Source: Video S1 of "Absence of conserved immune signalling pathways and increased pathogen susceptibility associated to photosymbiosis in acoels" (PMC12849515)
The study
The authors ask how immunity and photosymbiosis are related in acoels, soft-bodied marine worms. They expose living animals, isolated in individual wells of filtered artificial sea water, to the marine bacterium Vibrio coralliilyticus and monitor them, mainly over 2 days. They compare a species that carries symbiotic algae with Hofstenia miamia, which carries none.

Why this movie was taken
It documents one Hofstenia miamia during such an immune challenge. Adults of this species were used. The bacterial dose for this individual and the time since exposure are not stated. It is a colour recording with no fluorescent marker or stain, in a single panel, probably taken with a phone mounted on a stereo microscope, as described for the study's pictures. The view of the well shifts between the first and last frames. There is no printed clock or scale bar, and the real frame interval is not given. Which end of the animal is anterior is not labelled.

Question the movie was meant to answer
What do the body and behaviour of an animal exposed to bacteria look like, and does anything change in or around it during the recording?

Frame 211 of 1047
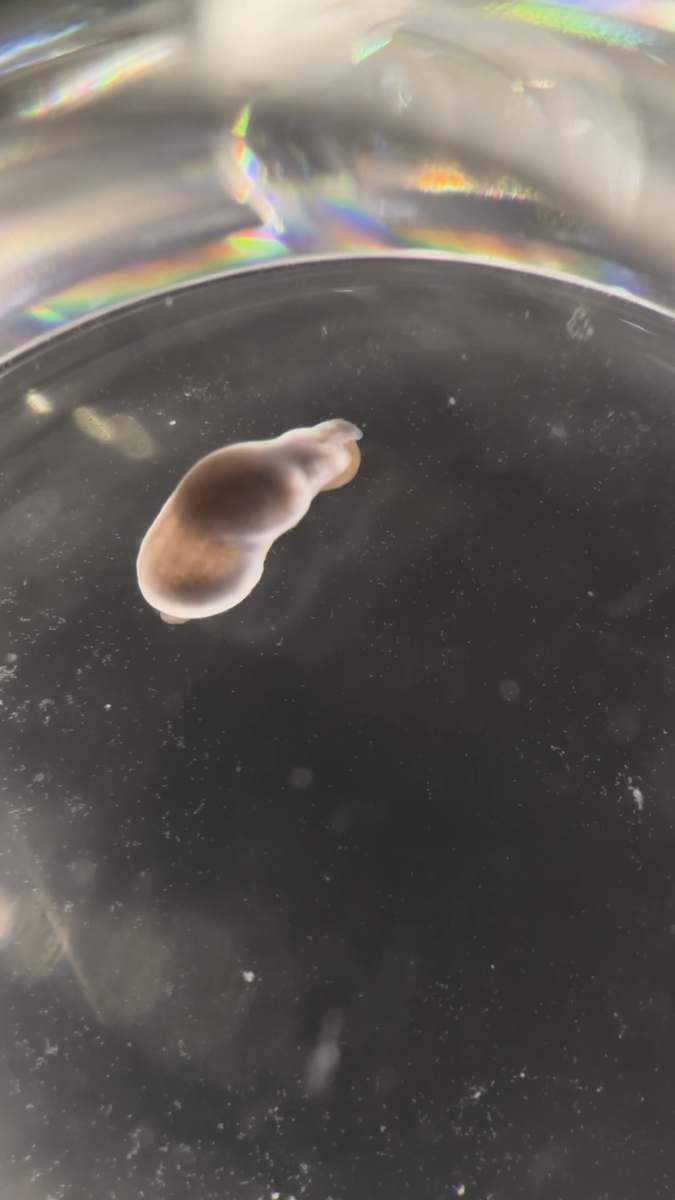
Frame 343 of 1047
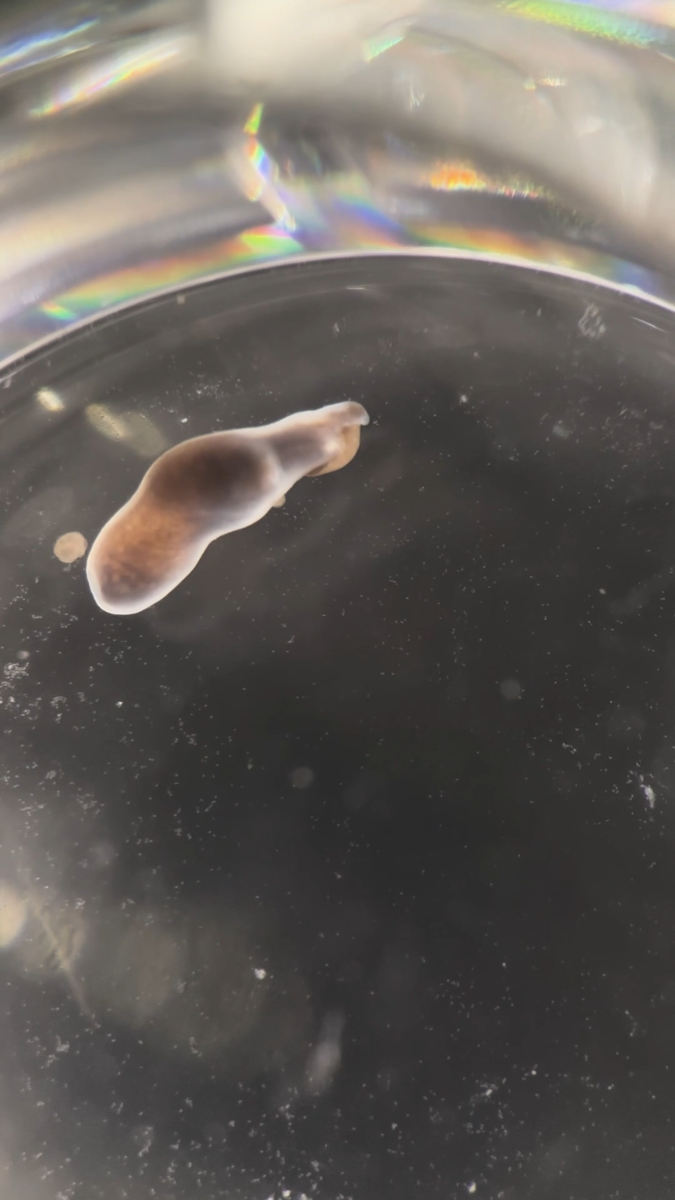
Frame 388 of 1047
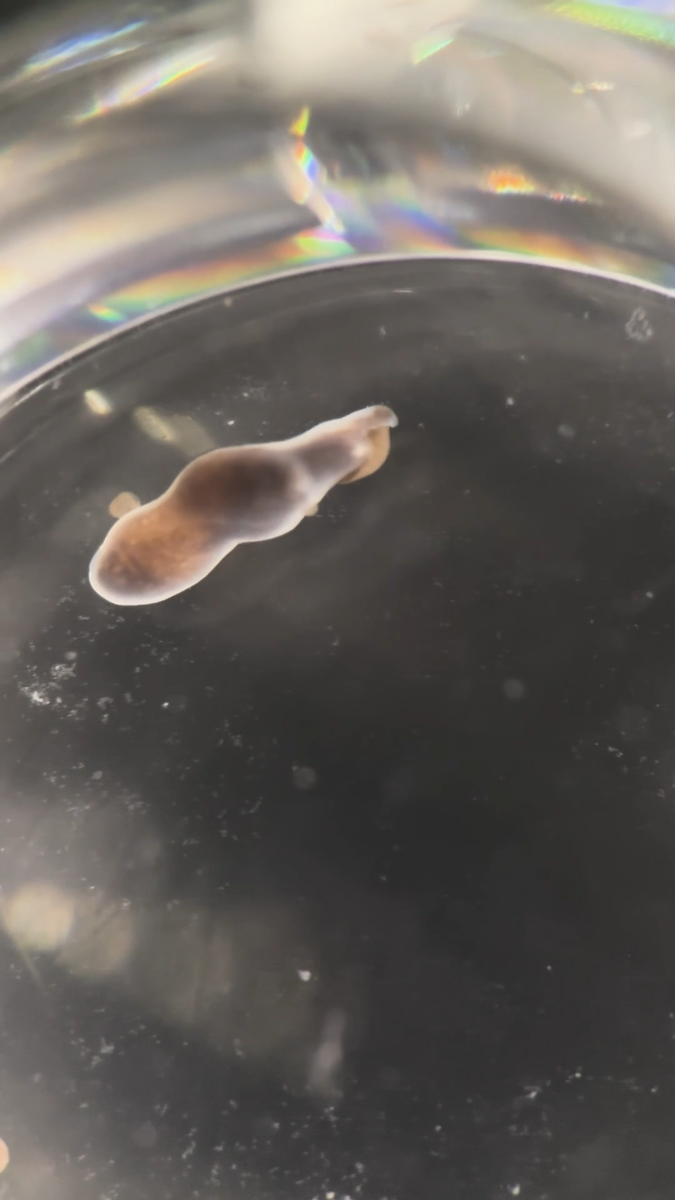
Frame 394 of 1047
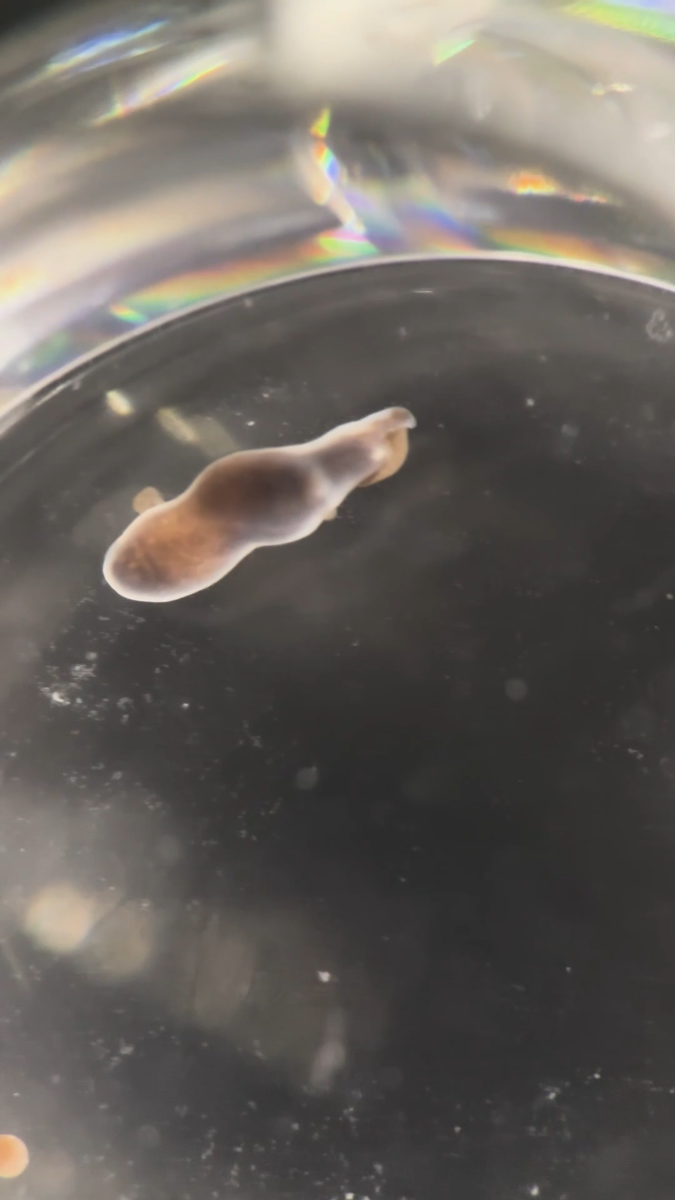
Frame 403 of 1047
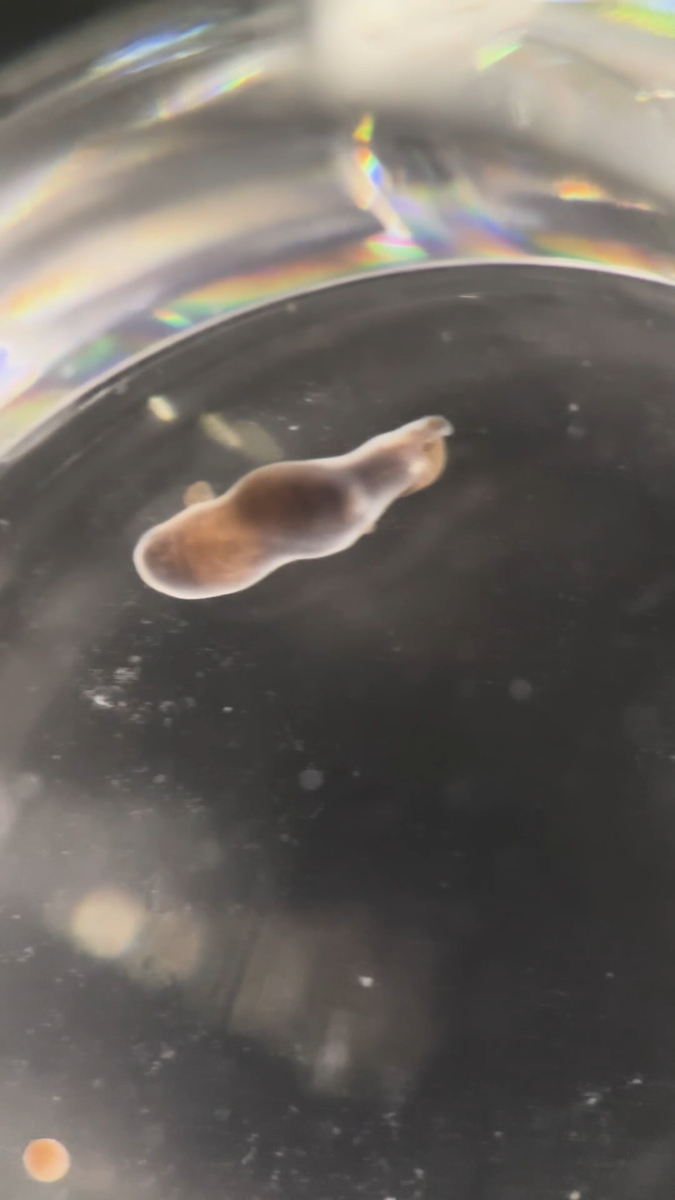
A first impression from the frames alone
Several similar tan bodies on or from one worm, perhaps stages of one shedding process. Seen: four bodies of similar tan tone and rounded form are associated with this worm. One is held at the tail, a small one sits at the waist on the same flank (about 179-418), a lump emerges from under the front (about 211-239), and a fleck comes free at the edge of the bulge (about 583-597). Inference: they could be one kind of material at different stages of release, such as rounded-off tissue, mucus-bound cells or expelled gut contents. Shedding damaged or infected material would be a plausible defence. The release itself is hidden, and colour similarity does not prove identity.

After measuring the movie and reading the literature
Worm sheds tan tissue at both ends
In one film of one marine worm exposed to bacteria, a tan bulge near the tail pinches off a small fleck once, and a separate tan lump emerges from under the front; the paper already reports spheres from the tail and mouth, and nothing here shows that shedding is a defence.

What cannot be tested comes first: this is one worm in one film, with no control, no underside view and no analysis of the bodies. Their composition and any defence role remain open.

The first reader's four tan bodies are all present. At the tail, an orange-tan bulge is there from the first frame and stays attached to the end. At frame 595 a nub forms on it, at 597 it hangs by a neck, and by 599-601 it is a free fleck about 10 px wide, against a body axis near 285 px. The reader thought release was hidden; in this single event it is visible.

At the other end, a mottled oval lump emerges from under the swollen front at about frames 195-227. Its first site was bare floor earlier, also after drift correction, so it was not lying there. Its exit is unseen. The mouth is likely, but carriage beneath the moving body is possible. The waist bump rides with the flank until about frame 441 and is never seen to leave.

So one of four bodies is seen to detach. Bulge and fleck are stages of one process; extending this to the other two is not supported. The lump leaves from the opposite end, and its colour differs from the bulge in 6 of 6 same-frame comparisons, by 9-15 Lab units. The smaller bodies cannot be compared.

I first took the fleck's later absence as removal by the worm. With camera drift its place is clear only in the last few frames; no sharp fleck is there, but a blurred spot lies nearby. Removal is likely, not shown. Bulge growth could not be measured.

The best reading, about even odds, is a herniation near the tail that fragments, plus a separate bolus from the mouth. Ordinary food egestion explains the lump nearly as well. An egg is less likely, although this species lays through its mouth.

The source paper already reports a posterior sphere and a mouth-expelled sphere in this video and proposes disposal of digested pathogens. Only the visible pinch-off and the waist bump are extra. Xenoturbella releases gametes through mostly posterior ruptures, so the site has a precedent.

A decisive test is to film control and exposed worms from below and stain bulge, fleck and lump separately for worm nuclei and Vibrio: one shared process predicts worm tissue in all three; egestion predicts food remains or bacteria in the lump alone.

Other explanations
Ordinary egestion of undigested food, unrelated to bacteria (lump only): about 40%. For: acoels lack an anus and routinely egest by mouth (source text), and these animals are fed Artemia. Against: nothing decisive.
Egg laying (lump only): about 10%. For: H. miamia lays through its mouth after contractions (PMC13004597). Against: the lump is oval, about 38 x 28 px, and mottled, and is not seen placed on the floor. The two round orange bodies in the well are of different sizes and much redder; their identity is unknown.
Mechanical injury with herniation (bulge): about 30%. For: already present at frame 1. Against: nothing in the film; other exposed wells also held spheres, but control wells are not described.
Pre-existing debris carried under or stuck to the worm: about 15% for the lump, about 20% for the bump. Stationary debris is excluded for the lump; carried debris is not. For the fleck it is under 3%, because a neck joins it to the bulge.
Camera or reflection artefact: under 2%.

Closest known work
Nearest: PMC12849515 (opened in passages), the same film, with posterior and mouth spheres and the disposal idea. Left as new: only the fleck visibly pinching off the bulge, and the waist bump.
PMC13004597 (opened in passages): H. miamia moves eggs forward by contractions and lays them through the mouth. Same exit, different cargo; it also cites egg release through body-wall breaks in other acoels.
PMC9938242 (opened in passages): Xenoturbella bocki releases gametes through body-wall ruptures after induced spawning, most often posterior (194 animals in its table), where the wall is thin. Same kind of site; differs in cargo, cause and species.
PMC13089338 (search abstract only, not opened): Nematostella vents fluid through transient aboral ruptures; a mechanical analogy only.

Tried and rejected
Bulge growth by colour threshold: failed as a measure, because it fell to 42 px at frame 161 while the bulge was plainly visible. 'Similar tan' as evidence of identity: came out against (6 of 6 bulge-lump comparisons differ); bump and fleck are too small and blurred to compare. Automatic fleck search at 1031-1045: uninformative, because the brightest pixels were the worm's edge; the drift-corrected view replaced it. Swallowing of the fleck: dropped as a claim. Stationary lump uncovered by the worm: rejected with drift correction. Fleck as a passing speck: rejected; a separate speck lies beside it. Searches for pathogen-driven shedding in acoels or planarians gave no closer title or abstract.

